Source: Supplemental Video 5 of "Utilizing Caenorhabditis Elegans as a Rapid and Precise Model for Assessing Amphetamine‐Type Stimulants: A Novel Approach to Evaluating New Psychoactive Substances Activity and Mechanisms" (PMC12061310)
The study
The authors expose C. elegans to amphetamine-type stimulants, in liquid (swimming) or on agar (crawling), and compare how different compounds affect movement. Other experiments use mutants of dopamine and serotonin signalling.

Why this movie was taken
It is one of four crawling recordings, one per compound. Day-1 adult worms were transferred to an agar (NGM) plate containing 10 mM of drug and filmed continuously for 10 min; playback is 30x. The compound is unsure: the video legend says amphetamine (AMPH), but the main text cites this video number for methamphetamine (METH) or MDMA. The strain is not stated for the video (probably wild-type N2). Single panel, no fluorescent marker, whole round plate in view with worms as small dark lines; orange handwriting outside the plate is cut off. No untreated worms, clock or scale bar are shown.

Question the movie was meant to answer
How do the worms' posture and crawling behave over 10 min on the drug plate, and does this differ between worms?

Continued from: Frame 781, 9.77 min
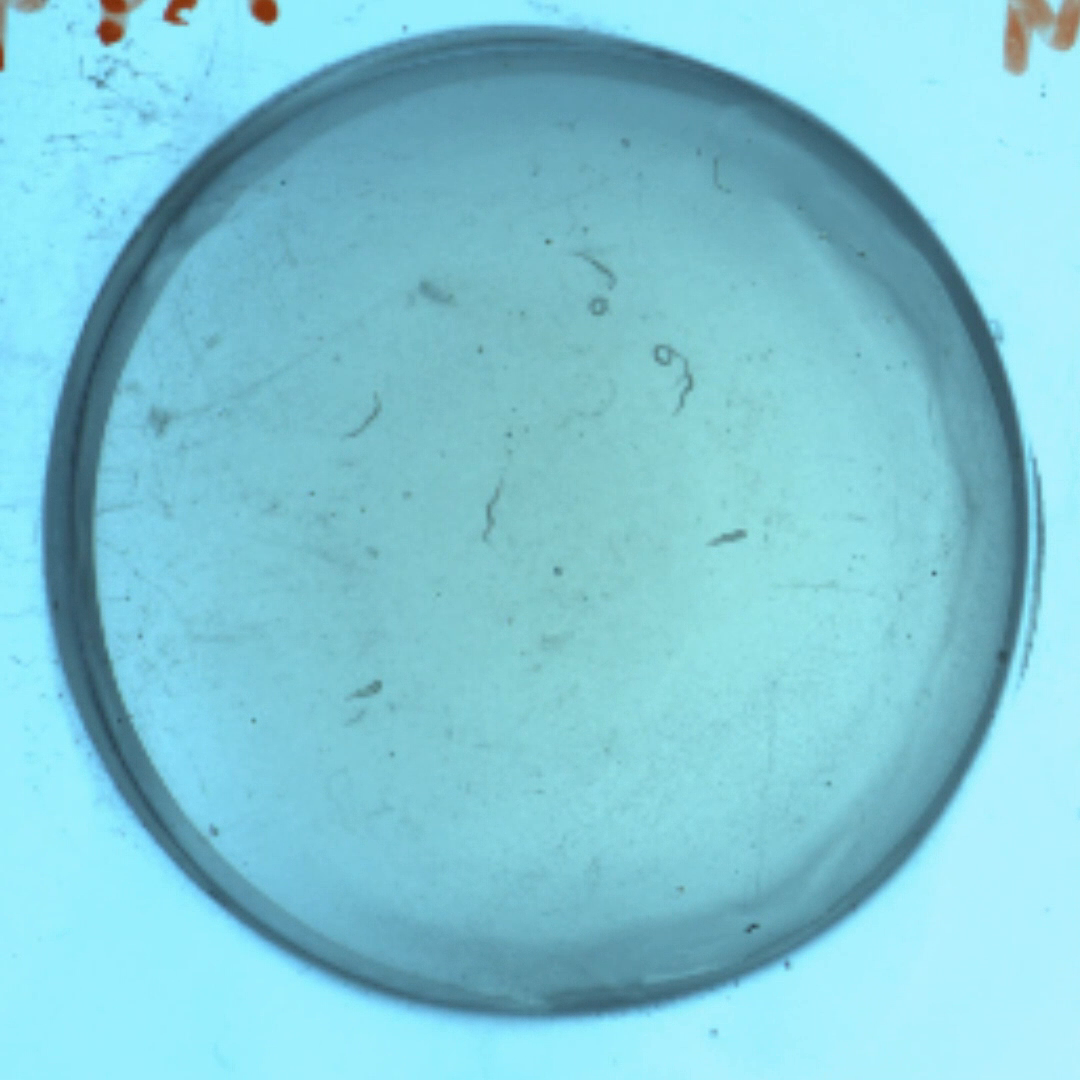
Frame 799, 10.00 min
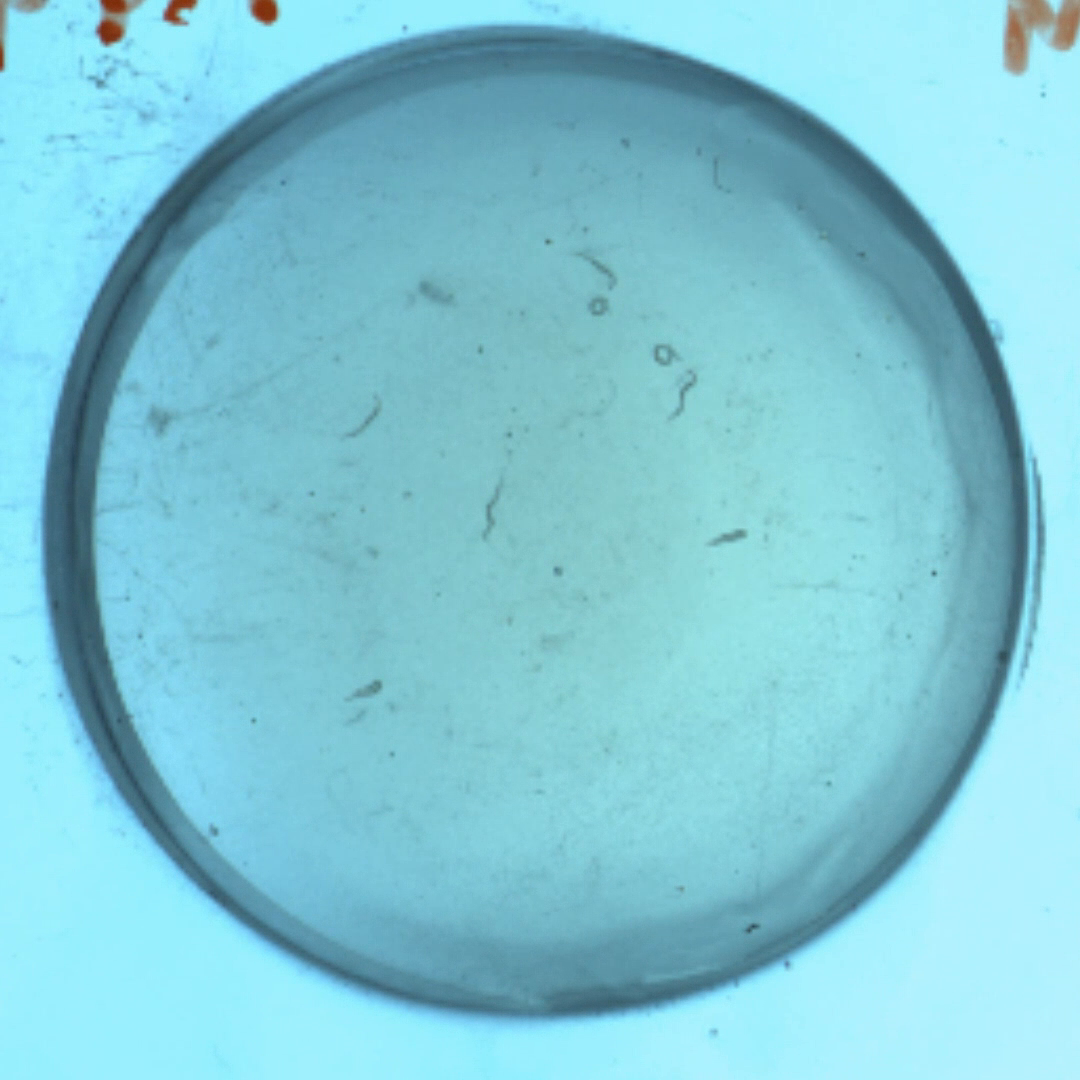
The late crawl is over: the worm that had passed the oval worm travels little further in these 14 s. It draws the end nearest the oval away, then bends it into a hook by about 9.92 min and holds it to the end. That end trailed during the crawl, but the worm may have been reversing, so it could be head or tail. Its muscles still contract, yet the bend remains local, again showing that its circuit produces propulsion only in bouts.

The oval now stands clear with one short end protruding and stays coiled, making an exchange of shapes less likely. The former compact-S worm has held its ring for over four minutes; the other three and both spindles do not visibly change.

After roughly six to nine and a half minutes on the drug, the six worms share poor sustained travel but not posture. Disturbed coordination, perhaps through raised amines or direct channel action, fits better than uniform paralysis, but this movie cannot establish the drug effect or its target.

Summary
Crawling depends on dorsal and ventral body-wall muscles contracting in opposition while each bend travels along the body and pushes against the agar. On this plate the worms keep bending, but the bends rarely carry them far. The opening view is a later still, matching the plate near 3.9 min, because the agar is then empty until the first worm is placed at about 0.5 min. Others follow up to about 3.66 min, so exposures are staggered. The first worm folds, holds a C until about 2.3 min, then creeps away. The third crawls about 1.7 body lengths after placement and stops by about 1.5 min. The sixth makes a turn-like fold and runs about two body lengths within 12 s, then backs up and stalls. From 2.7 to 4.8 min several worms loop, kink or unfold almost in place, one switching its loop between its two ends. That worm closes into a ring by 5.6 min and stays coiled to the end. Two others coil by 7.27 min: one stays coiled, the other reopens and recoils, and a fourth coils from about 7.7 to 8.2 min and again near 8.4 min. One worm still crawls at 9.15–9.77 min, so propulsion is intermittent rather than abolished.

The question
The movie answers this partly. The worms share poor sustained travel after the first minutes, but not posture. At 10.00 min two are coiled, one is hooked at one end, one is extended with alternating bends, and two lie as shallow arcs. Mobility differs too: the isolated second worm stays where it was placed from 1.05 min onward, while another travels late. Comparing 2.66, 4.76 and 10.00 min shows this best, along with the ring at 5.60–6.02 min and the crawl at 9.15–9.36 min. In the companion crawling movies most worms end as closed rings on the METH and MDMA plates, but few do on the MDA plate, so sustained coiling is not unique to this plate and is far from universal here. None of these plates is untreated. Without untreated worms, a confirmed compound or equal exposure times, the movie cannot show that the drug caused these behaviours, or through which target.

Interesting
1. Coiling is sustained in two worms but cyclic in others. One side's motor drive may repeatedly escape cross-inhibition. The difference is clear, the mechanism a guess. In other work the tyramine receptor SER-2 inhibits the GABA neurons of ventral muscle and helps tight ventral turns (PMC3614513), so an amine acting there is one candidate. Calcium imaging of motor neurons and muscle, with GABA, *dat-1*, *dop-3*, *ser-2* and *lgc-55* mutants, would test it on drug and control plates.

2. The two stillest worms lose alternating bends: the isolated one goes from an S to a shallow arc between about 5.5 and 6.0 min, and the uppermost from a zigzag at 2.66 min to a shallow arc at 10.00 min. Muscle tone may be fading, or handling injured them. I am confident of the first change, which is quick enough to be an active adjustment, and less of the second, since a fixed speck beside that worm also blurs. Higher-resolution curvature tracking and recovery on drug-free agar would separate these.

3. The oval worm apparently stays coiled when another worm meets it near 9.3 min. Touch sensing or escape output may be suppressed, but this is one weak contact, so confidence is low. Calibrated touch with touch-neuron imaging, or optogenetic activation of those neurons, would distinguish sensory from motor failure.

